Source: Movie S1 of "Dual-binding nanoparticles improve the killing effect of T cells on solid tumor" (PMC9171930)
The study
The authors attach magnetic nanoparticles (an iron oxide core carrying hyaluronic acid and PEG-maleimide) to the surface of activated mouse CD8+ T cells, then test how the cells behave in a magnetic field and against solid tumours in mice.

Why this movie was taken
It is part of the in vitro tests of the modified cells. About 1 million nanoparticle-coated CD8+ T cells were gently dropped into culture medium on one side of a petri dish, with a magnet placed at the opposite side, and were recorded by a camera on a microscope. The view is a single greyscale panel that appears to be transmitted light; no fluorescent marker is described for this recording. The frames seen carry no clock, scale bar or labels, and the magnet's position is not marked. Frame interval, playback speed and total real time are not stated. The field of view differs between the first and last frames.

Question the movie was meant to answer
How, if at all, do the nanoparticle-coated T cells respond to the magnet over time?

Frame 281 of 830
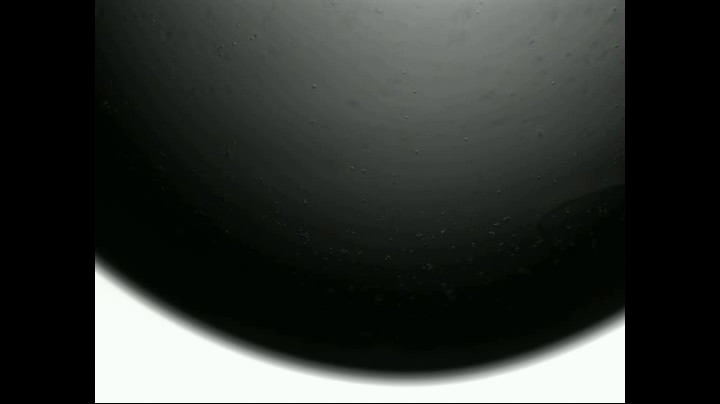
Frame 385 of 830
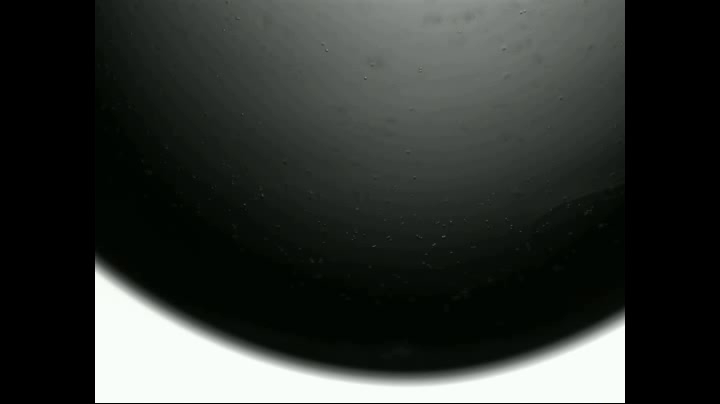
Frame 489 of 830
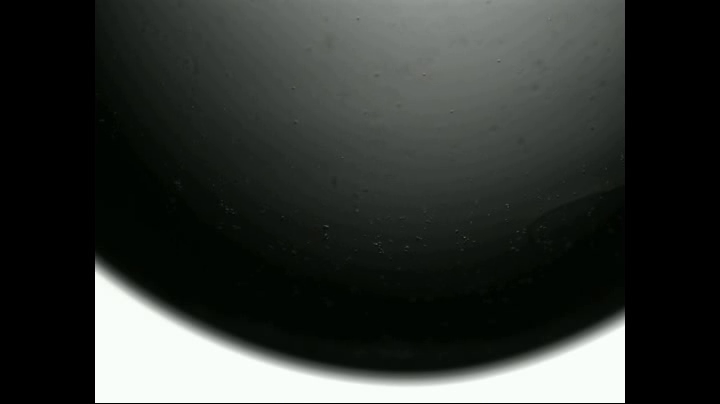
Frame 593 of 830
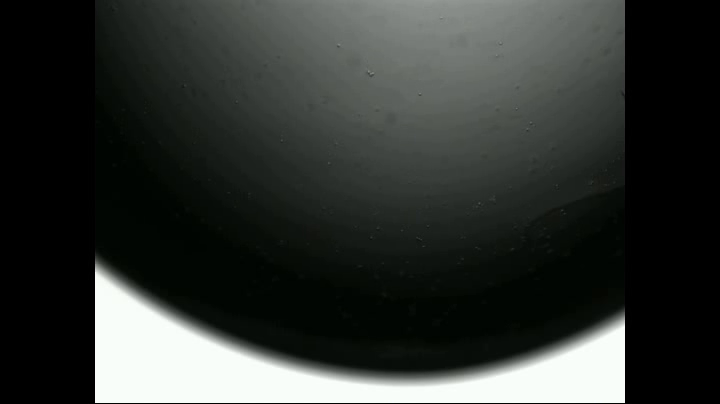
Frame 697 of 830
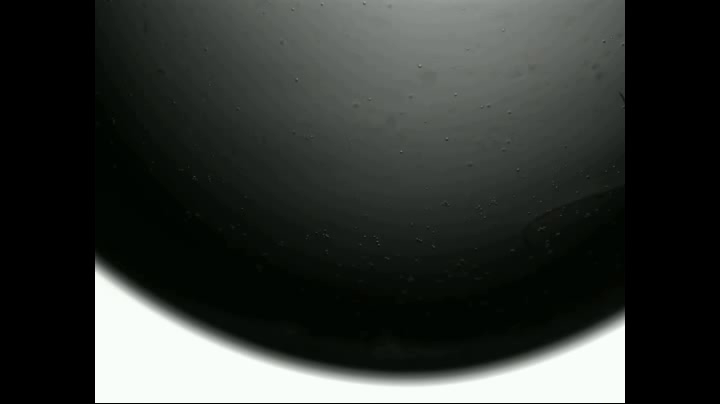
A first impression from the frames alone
Multicell aggregates outrun most single cells by far more than size alone should give. Seen in frames: aggregates cross much of the field within a few frames (263-271, 327-337, probably 473-479, 661-679, 733-759, 813-819) while most singles creep. At 827-829 the largest cluster covers seven to eight times the distance of the branched cluster, and fixed structures do not shift. Known physics: magnetic pull adds with iron content while viscous drag rises more slowly with size, so speed should rise with cell number. For N similar compact cells the gain is of order N to the two-thirds, several-fold for twenty cells. Inference: the larger lead needs a further cause, such as selective clumping of heavily loaded cells, free particle clumps acting as glue, greater height above the floor with less friction, or faster fluid there. If iron-rich cells clump selectively, aggregation would sort the population by load.

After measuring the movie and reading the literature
Magnet-pulled T-cell clumps overtake most single cells
Five of five measured clumps of magnetic T cells outran the typical single cell, but two kept close to the speed that size alone predicts and one lone, cell-sized object outran a twenty-cell clump, so an extra clump-specific cause is not shown.

The tests that would settle the cause (magnet-free run, tracer beads, iron per cell, height) do not exist for this movie. What follows is about speed only.

A magnet draws nanoparticle-coated T cells toward the dish edge. After the cut at frame 703, 43 mobile small objects away from the rim move a median 2.1 px per kept step. Five of five measured clumps are faster: 8 (six or seven cells), 17 (about twenty), 42 and 46 (thirty to forty) and 59 (about twenty, 827-829). Stage motion and skipped frames are ruled out.

Pull adds up over cells while drag grows more slowly, giving roughly N^(2/3) for compact clumps. Against singles in the same region, two of five clumps match this rule within about 25%; three exceed it, 1.6-, 3.3- and 4.7-fold. Against the fastest local single only two of five exceed it, both measured over one step. Two sharp clumps of similar size differ 3.5-fold, so cell number is not the whole story.

Nor is a clump required for high speed. One sharp object of one- to two-cell size crossed the field at 22.7 px per step, beating the first twenty-cell clump. It is one of 11 validated fast small tracks and the only one above that clump's speed; none appeared in reversed or shuffled data. Unequal particle load, floor sticking or height would give such a spread. Singles stop and start abruptly, coating is patchy in Fig. 1C, and blurred, presumably higher, objects are also fast. None of these causes was measured.

At 263-265, two singles flanking a passing clump jumped 41 and 37 px, then 11 and 11, while far singles moved 3-8. This suggests a clump dragging fluid and neighbours rather than riding a broad current; it is two cells and one event.

The paper says only that cells moved rapidly and gathered at the side; Fig. 1G follows one cell, with clumps visible but undiscussed. Fig. 6 and the supplement text add no speeds; supplement images could not be opened. Chains of magnetic beads and nanoparticle clusters follow the same principle, and labelled stem cells clump and follow a magnet.

I conclude that this is a known physical effect in a new cell preparation. An excess in two or three of five clumps is seen but unexplained; selective clumping of iron-rich cells is possible, untested, and about 12% likely.

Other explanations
1. Clumps are selectively iron-rich, so clumping sorts cells by load: about 15% as main cause of the excess. For: A and D same size, 3.5-fold different; B and D beat the rule from the fastest local single. Against: 2 of 5 clumps need no excess; 1 lone cell-sized object beats A. Iron unmeasured.
2. Height above the floor with less friction: about 50% as a contributor. For: stick-and-slip singles; blurred objects cross very fast, about 60 px/step at 735-739, and a blurred clump at 809-813. Against as sole cause: A, C and D are all sharp yet differ 2.5-3.5-fold. Depth of field unknown.
3. Broad fluid stream: about 5%. Mobile singles across the field kept their usual 1.3-2.3 px/step as B, C and D passed; at 263-265 flanking singles jumped and far ones did not. A thin stream higher up, or one local to D, is not excluded without tracer beads.
4. Free particle clumps as glue: about 20%, overlaps rival 1. Dark ragged material on some cells in Movie S2, composition unknown.
5. Frame skipping, splice or stage motion: excluded.
6. Mis-linking: unlikely for A (10 positions) and C; possible for the one-step clumps B and D, whose shapes do match between frames.

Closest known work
Nearest: PMC5690466 (passages opened). Superparamagnetic bead chains of 2-27 beads tracked toward a magnet against single beads; force sums over beads while drag grows less than in proportion. Same: groups compared with singles by speed. Differs: uniform beads, no cells.
PMC10672830 (passages opened): magnetic clusters collide, grow and gain force and velocity (cooperative magnetophoresis). Differs: nanoparticles.
PMC12189464 (passages opened): iron-labelled stem cells clump in a field and the clumps follow a magnet. Differs: no speed against cell number in the passages read.
PMC11857336 (search opening only): cell tracking velocimetry measures magnetic susceptibility of single cells, so load can set speed.
PMC6341614 (search opening only): magnetic T cells retained in nodes by a magnet.
Left as new: only the preparation (clumps of particle-coated T cells) and an unexplained excess in 2-3 of 5 clumps.

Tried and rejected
A loose three-point fast-object linker gave many chance links (repeated hits at x about 559 and 408); replaced by links of at least five points with reversed and shuffled controls. The slow tracker's area-speed plot is uninformative for large objects: its large 'tracks' are mostly static blurred marks and it misses fast clumps. Sharpness against speed: output cut off and static debris confounds blur; not used. Early-segment darkness near the rim breaks links, so scaling was tested only after 703. Movie S2 singles cannot be called unresponsive: their interior texture changes, so they may turn in place. My first draft said half of the lead is what size predicts; that was too loose and is replaced by counts. The supplement's images could not be opened.

